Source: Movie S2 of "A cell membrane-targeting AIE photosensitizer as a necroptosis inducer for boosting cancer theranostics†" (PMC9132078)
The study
The authors made TBMPEI, a positively charged, red/near-infrared-emitting photosensitizer intended to produce reactive oxygen species when illuminated, and test what it does to cultured cancer cells and to tumours in mice, with and without light.

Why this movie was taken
It follows live cultured 4T1 cells (mouse breast cancer) in real time on a confocal laser scanning microscope. The cells were most likely stained with TBMPEI (10 µM) and the DNA dye Hoechst 33342 (1 µM), then scanned repeatedly with a 488 nm laser, which serves as the light treatment. A single panel is shown: blue is Hoechst, marking nuclei; the TBMPEI channel is not displayed. The paper gives about 6 min of irradiation in 60 loops, but this file has 100 frames, so the time per frame is uncertain. No clock or scale bar is visible. A separate movie shows control cells with Hoechst only.

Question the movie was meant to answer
What, if anything, happens to the nuclei and their DNA stain during continuous light irradiation of photosensitizer-treated cells?

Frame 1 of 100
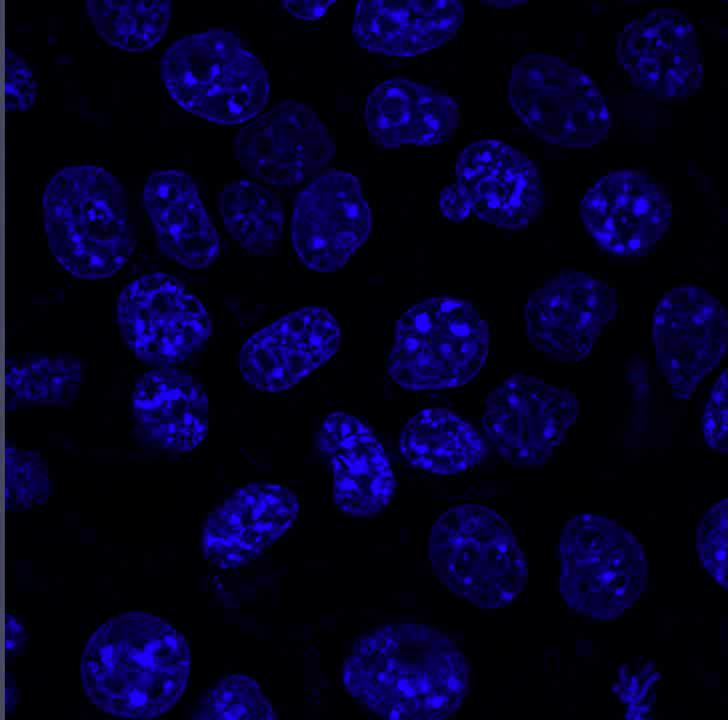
These 4T1 mouse breast cancer cells are seen only through their DNA: Hoechst fluoresces when it sits in the minor groove of AT-rich sequence, so cytoplasm and membranes stay almost dark. Mouse nuclei gather AT-rich satellite repeats from around their centromeres into chromocentres, the bright spots here, while less compact euchromatin stains faintly. Heterochromatin lining the envelope gives many nuclei a thin rim, and the round dark holes, some ringed by bright chromatin, are probably nucleoli.

The experiment asks whether this organisation survives photosensitization. Excited TBMPEI should pass energy or electrons to oxygen, making short-lived reactive species that damage molecules close to where the dye sits. This view does not show it, but what appears to be the TBMPEI channel of the same cells has the dye on cell borders and cytoplasmic spots and nearly absent from nuclei. Membranes and vesicles are therefore likelier first targets than DNA.

At the start, the population looks largely intact: most nuclei are smooth ovals with sharp chromocentres, and none shows the uniform, shrunken condensation of pyknosis. One cell near the lower edge has condensed, finger-like chromosomes without a nuclear outline, so it is in mitosis. Another nucleus carries a small DNA-containing bud or micronucleus, a common sign of chromosome instability in tumour cells. Differences in brightness between nuclei probably reflect DNA content, dye uptake and focal depth, giving each nucleus its own baseline.

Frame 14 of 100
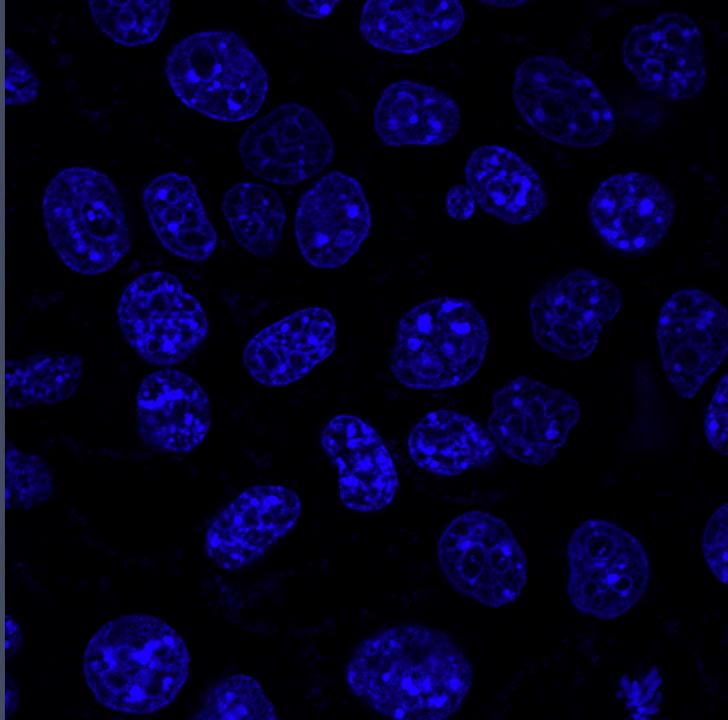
The nuclei stay whole while the level at which they are cut begins to change. DNA traces a sharper line along the envelope and around the nucleoli in many cells, and the bilobed nucleus, blurred at its margin at the start, gains a crisp rim. The large chromocentres hold their positions, so the genome is not being wholesale rearranged. Most nuclear profiles narrow slightly, typically by about 6%, but by 12–19% in some.

Early chromatin compaction against the lamina and nucleolar surface could look like this. In HeLa cells, ATP depletion compacts chromatin within 10 minutes (PMC3694102), and photo-oxidative damage to mitochondria or membranes could have that effect. A shift of the optical section from the nuclear surface toward its interior would equally reveal rims and nucleoli, and would explain why different nuclei sharpen at different times. Some early crispening is also not biological, because untreated control nuclei show it over their first frames. Compaction is therefore only possible.

The small DNA body now sits apart from its neighbouring nucleus, making a micronucleus likelier than a bud, though a thin bridge could lie out of plane. The mitotic chromosomes have drawn into a slightly tighter cluster. No general loss of Hoechst signal or pyknosis is visible.

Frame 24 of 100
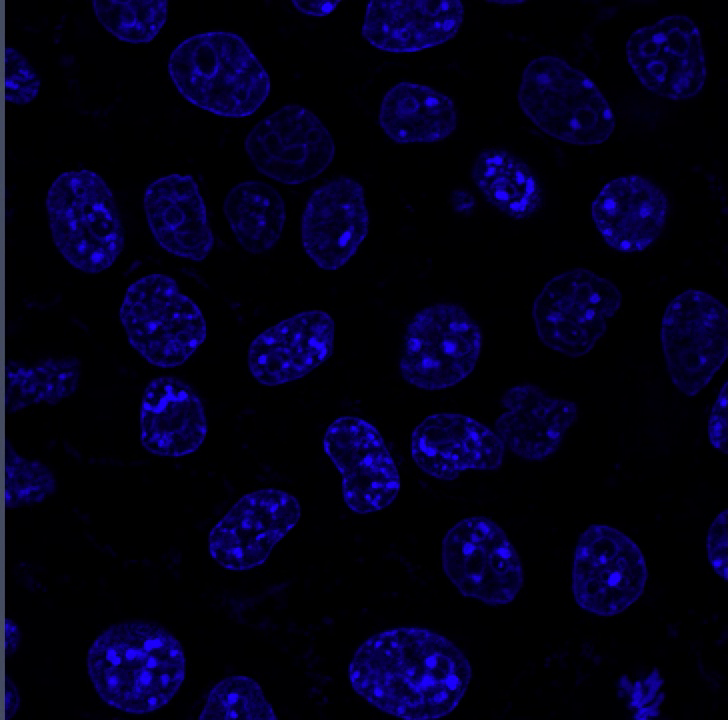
The nuclei are losing Hoechst signal, gradually and across most of the population, with the diffuse euchromatin fading more obviously than the brightest chromocentres. Simple bleaching fits poorly: brightness held up through frame 14 before falling, and control cells carrying Hoechst alone keep more than 90% of their nuclear signal over 60 frames, though their exposure per frame may differ. Displacement by TBMPEI entering the nucleus also lacks support, because the companion TBMPEI channel of these cells stays nearly dark over nuclei and dims further. Oxidised Hoechst remains possible; peroxide can shift the related Hoechst 33258 into green-emitting forms (PMC4246133).

The optical section is also moving through the cells, which weakens the case for compaction and can itself dim euchromatin, since the nuclear interior holds less DNA than the rim. Some nuclei lose their sharp rim while the large one near the lower edge gains one; chromocentres appear or vanish within several nuclei, and the micronucleus nearly fades out as its neighbour's outline blurs. Cells changing height could do this as well as stage drift, so smaller outlines need not mean shrinkage.

The envelopes show no clear rupture, and no nucleus has become pyknotic. The mitotic chromosomes remain one cluster without separating, though the interval may be too short to show arrest.

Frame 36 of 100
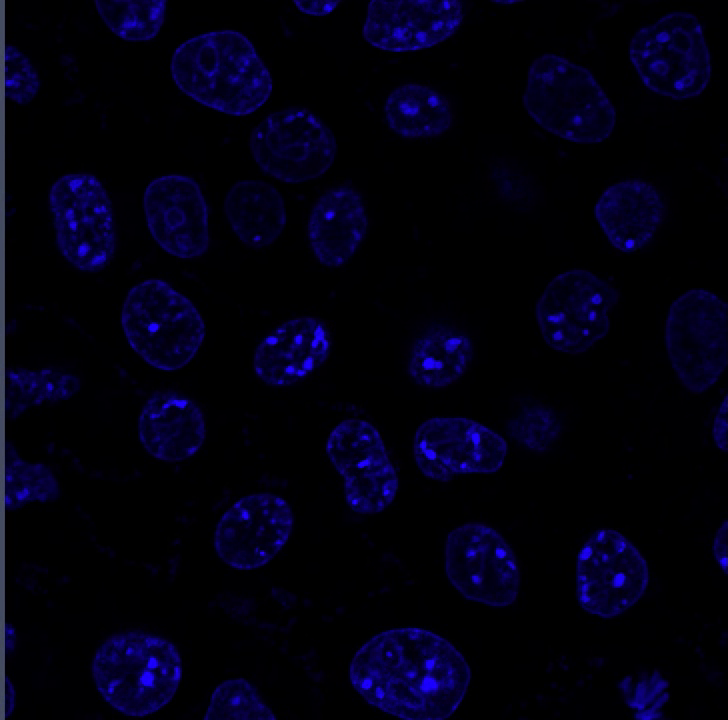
The cells are shifting in height relative to the optical section, and this now explains the largest changes. The nucleus beside the micronucleus blurs and fades from sight within about eight frames, and the central nucleus shrinks to a small, soft-edged profile that still holds bright chromocentres. That is how a section leaving through a nucleus's cap should look. Fragmenting or pyknotic DNA would instead stay bright and condense. Neighbouring nuclei keep broad, rimmed profiles, so the cells probably sit at different heights or are moving unequally.

Cell swelling is a good candidate for the movement. In the companion TBMPEI channel the same cells' borders become smoother and rounder, and a few membrane-ringed bubbles appear beside them, whereas nuclei in the Hoechst-only control keep their focus and size. Light-activated membrane photosensitizers swell and bubble other cancer cells within 10 minutes (PMC9561775). Stage drift may add to it.

Diffuse euchromatin keeps dimming even in several nuclei with sharp envelopes, through dye loss or because the section has reached their DNA-poor interior. It is not uniform: a nucleus at lower right now shows more bright chromocentres, which argues against complete dye displacement.

The mitotic chromosomes show clearer finger-like arms but have not separated. No envelope visibly ruptures, so nuclear death is not yet evident.

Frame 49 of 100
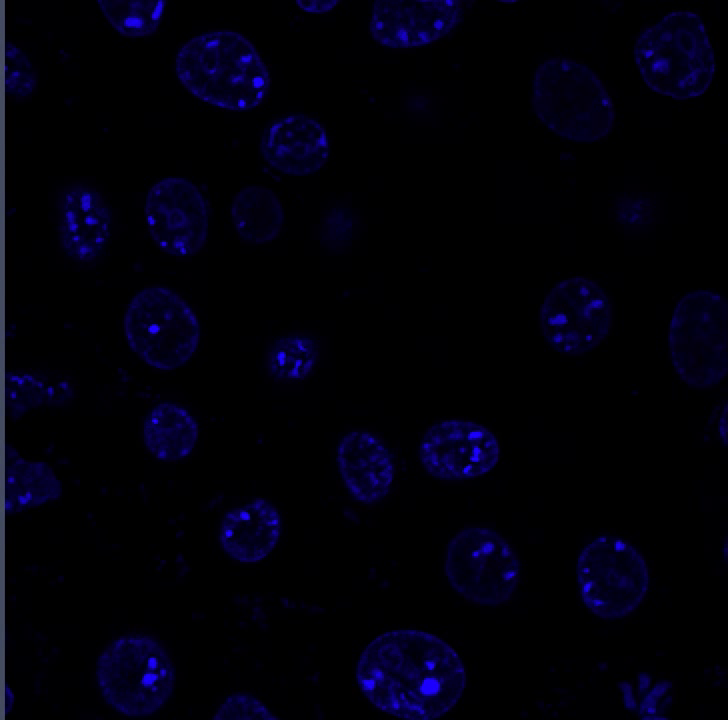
The nuclei keep passing out of the optical section one after another, which reflects geometry more than death. The central nucleus, a small one above it and two others narrow, blur and fade without condensing or scattering fragments, while broader neighbours keep sharp envelopes. Bright chromocentres meanwhile come into view in the large upper-left nucleus, so Hoechst is still on its DNA. At lower right, several of the chromocentres I noted earlier are gone again, so their apparent gain was probably sectioning.

Several remaining nuclei look smoother and rounder: the bilobed one becomes a simple oval, and two others lose their notches. Plane movement past a surface fold would do this. Another possibility is that damaged cells are losing the cytoskeletal tension that flattens nuclei, letting them round up and rise; side views would be needed to tell.

The mitotic chromosomes splay into separate arms but dim, with no anaphase. No pyknosis or envelope rupture is evident.

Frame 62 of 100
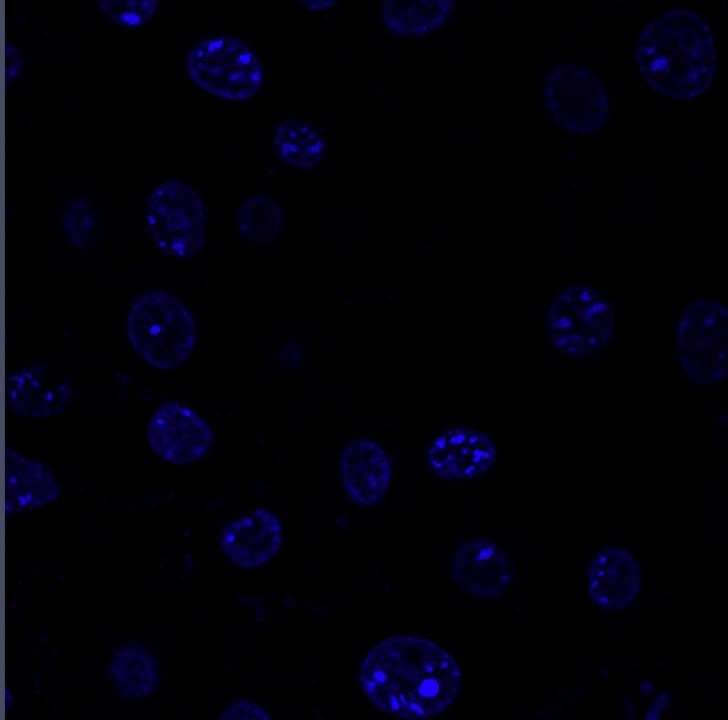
The section is still leaving nuclei through their caps, so the cells' height is changing faster than their chromatin. The chromocentre-rich nucleus at far left fades mostly in the first half of the interval, then lingers as haze; the small central nucleus follows, and a lower-left one blurs. None condenses or fragments first. A nucleus left of centre instead broadens, so nuclei lie at different heights or the cells are moving unequally.

Modest shrinkage remains possible. Several nuclei narrow while keeping sharp rims and the same chromocentres, including the one with a single bright spot and its neighbour above. That could be water loss or compaction, but the neighbour's chromocentres barely change spacing, which argues against uniform contraction.

Hoechst still labels chromocentres strongly in the large lower nucleus and a smaller one right of centre, so wholesale dye displacement is unlikely. The mitotic chromosomes are reduced to a few visible arms, which looks like sectioning rather than anaphase. Rupture and pyknosis remain undetected, but vanished nuclei can no longer be assessed.

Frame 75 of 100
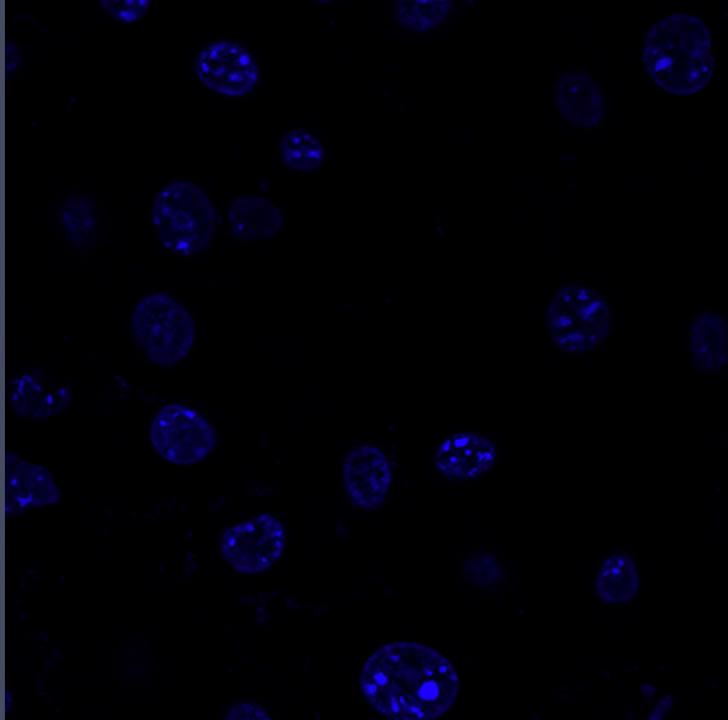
The nuclei continue to slip through the optical section, with little sign that their DNA is being dismantled. The lower-right nucleus with one prominent chromocentre loses that spot and its rim mostly in the first half of the interval, ending as haze, while the lower-left one all but vanishes; neither condenses first.

Left of centre, two neighbours change shape. One becomes rounder with almost no change in area. Its faint neighbour narrows until about frame 67, then widens by nearly a fifth over six frames, shifts sideways and stretches from almost round into an elongated profile, while the chromocentre it already had dims and brightens again. Steady drift of the stage would not bend and move one nucleus this way, so these cells are probably deforming or pushing on each other.

The single-spot nucleus loses its chromocentre but keeps most of its outline, so the narrowing I called possible shrinkage there is better explained by sectioning. The upper-right nucleus gains a shallow notch, so rounding is not general.

Chromocentres in the large lower nucleus stay bright and in place, so any Hoechst bleaching or displacement is slow or uneven here. The mitotic chromosomes have nearly left view. No pyknosis or rupture is evident.

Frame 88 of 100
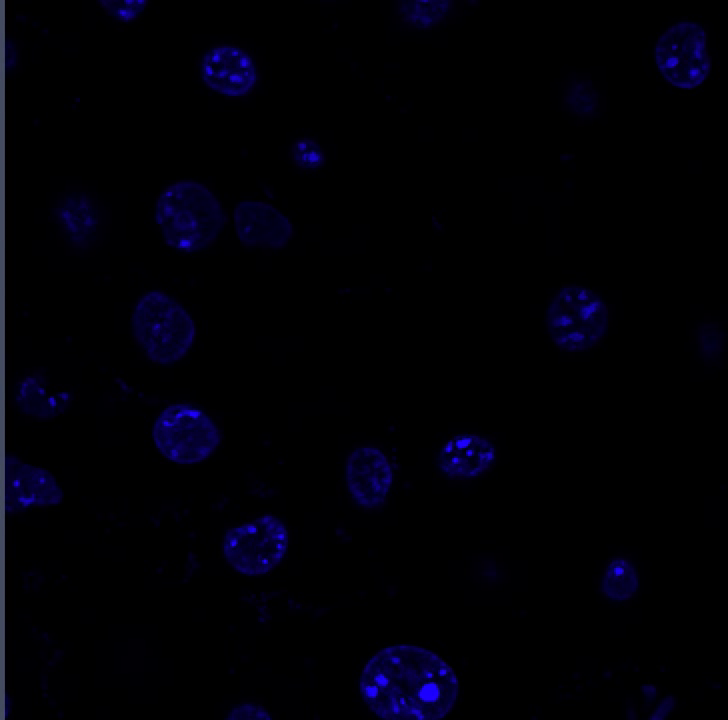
The cells still behave like intact nuclei changing height, with one possible exception. Two dim nuclei at the right fade to haze and the lower-right nucleus narrows to a single chromocentre. Near the top left, one group lurches at frame 76: in a single frame the faint nucleus left of centre widens by about a tenth and moves sideways while the small nucleus above it narrows by about a tenth. Distant nuclei hardly change, and the companion TBMPEI channel shows nearby cell borders moving together. A local release or push between cells fits this; a jump of the whole stage does not.

The small nucleus near the top then shrinks to a tight group of bright chromocentres, about half its starting area, two of them closer together. That could be early condensation, but its soft edge and nearly unchanged brightness fit its cap better. The upper-right nucleus also contracts in outline and its notch deepens, again without uniform brightening. The far-left nucleus regains faint spots within its haze.

Chromocentres in the large lower nucleus remain bright and in place, so Hoechst still binds heterochromatin after prolonged scanning. Envelope rupture and definite pyknosis remain unseen.

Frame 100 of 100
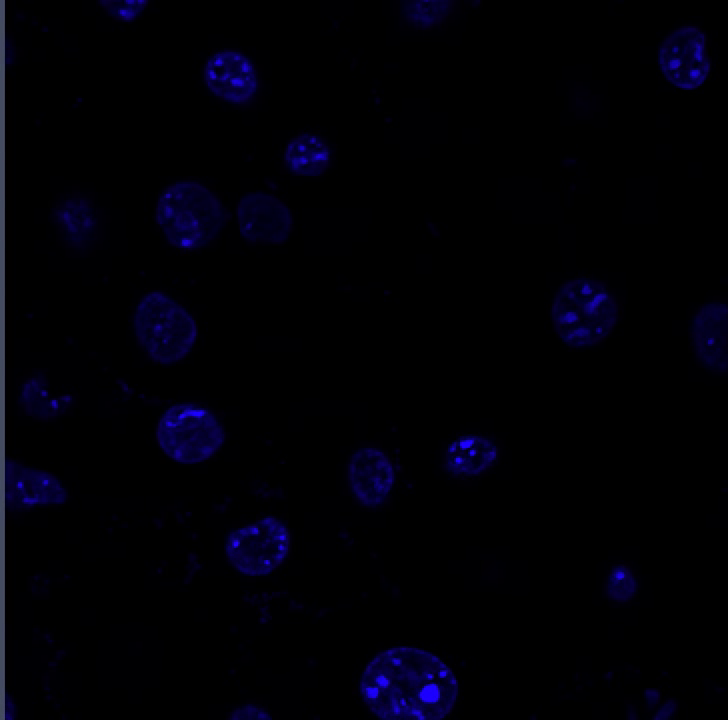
Three nuclei that seemed lost or shrinking are coming back into the section. The small nucleus near the top nearly doubles its area in a single frame, at frame 93, regaining a rounder outline and well-spaced chromocentres, so the early condensation I raised there was almost certainly its cap; pyknosis would not reverse like this. Its immediate neighbours shift sideways in the same frame while distant nuclei stay put, and the cell borders around it move in the companion TBMPEI channel. This is a local mechanical event, perhaps a swollen cell giving way or losing adhesion, not stage drift; whether a membrane broke is not shown.

Separately, at the right edge, a nucleus grows from haze into a broad profile with a chromocentre from about frame 91, and the chromocentre-rich nucleus beside it broadens too. Meanwhile the upper-right haze nearly disappears and the single-spot nucleus at lower right narrows further.

At the end, Hoechst still marks chromocentres in most visible nuclei, despite the earlier dimming. That rules out complete dye loss, but not DNA damage, which Hoechst does not directly report, or death after the movie. No nucleus visibly ruptures or becomes pyknotic.

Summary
Hoechst in the DNA minor groove reports chromatin position and dye binding; excited TBMPEI should generate reactive oxygen species, but neither is shown here. Times are frame numbers because the interval is uncertain. A companion channel, apparently TBMPEI in the same cells, places that dye on cell borders and cytoplasmic spots, with very little in nuclei.

At frame 1 most 4T1 nuclei are broad and speckled, with bright chromocentres; one cell is mitotic. By frame 24 many nuclei show sharp envelope rims and nucleoli, while diffuse euchromatin dims. From about frame 36 to 75, many nuclei narrow, blur and vanish. This sequence, speckled surface, then rimmed interior, then soft cap, suggests the optical section is crossing the nuclei, so early chromatin compaction is doubtful. By frame 100, 10 of 25 interphase nuclei followed have left the section. Over the same period the companion channel shows cell borders rounding and membrane-ringed bubbles forming, so swelling or rounding cells probably carry their nuclei through the section, with stage drift possibly added. Local jumps at frames 76 and 93 move neighbouring nuclei together while distant ones stay still.

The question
The movie answers this partly. Visible Hoechst signal falls strongly across the field (frames 1, 24, 49, 75), but much of this is nuclei leaving the section. Hoechst-only control nuclei stay in focus, change little in area and keep more than 90% of their signal over 60 frames, so scanning alone is unlikely to explain the loss, though exposure per frame may differ. Nucleoplasmic signal in several rimmed nuclei falls to frame 49, then partly recovers, which fits a section crossing a DNA-poor interior better than progressive bleaching; some oxidation or loss of dye remains possible. Nuclear TBMPEI does not rise, so displacement of Hoechst by it is unsupported. Bright chromocentres at frame 100 rule out complete loss. Modest nuclear shrinkage remains possible. I saw no definite pyknosis, fragmentation or envelope rupture, though vanished nuclei cannot be judged. Hoechst does not directly report DNA breaks. Attributing the changes to TBMPEI plus light still needs a dark TBMPEI control, z-stacks and a membrane-integrity dye.

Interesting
1. Local groups of cells jump. At frame 93 a small nucleus nearly doubles its area in one frame and its neighbours shift; a smaller jump affects the same group at frame 76. A swollen cell giving way, or a lost adhesion, could release tension. Confidence that these are local cell movements is high, but low for rupture. Test with a membrane-impermeant dye and fast z-stacks.

2. The mitotic cell shows no anaphase before its chromosomes largely leave view by frame 75. Photodamage could stall the spindle or activate its checkpoint, but the recording may simply be too short. Confidence in arrest is very low. Test by following many cells with H2B and tubulin reporters for an hour, including dark controls.

3. Faint specks and strands lie outside nuclei from the first frames and become sparser, so they are not a late product of damage. They tend to lie where TBMPEI is bright, but similar specks occur in Hoechst-only controls, so bleed-through cannot explain them all; autofluorescent or Hoechst-trapping vesicles and mitochondrial DNA are possible. Confidence in their identity is low. Test with lysosomal, mitochondrial and DNA markers and unstained cells.

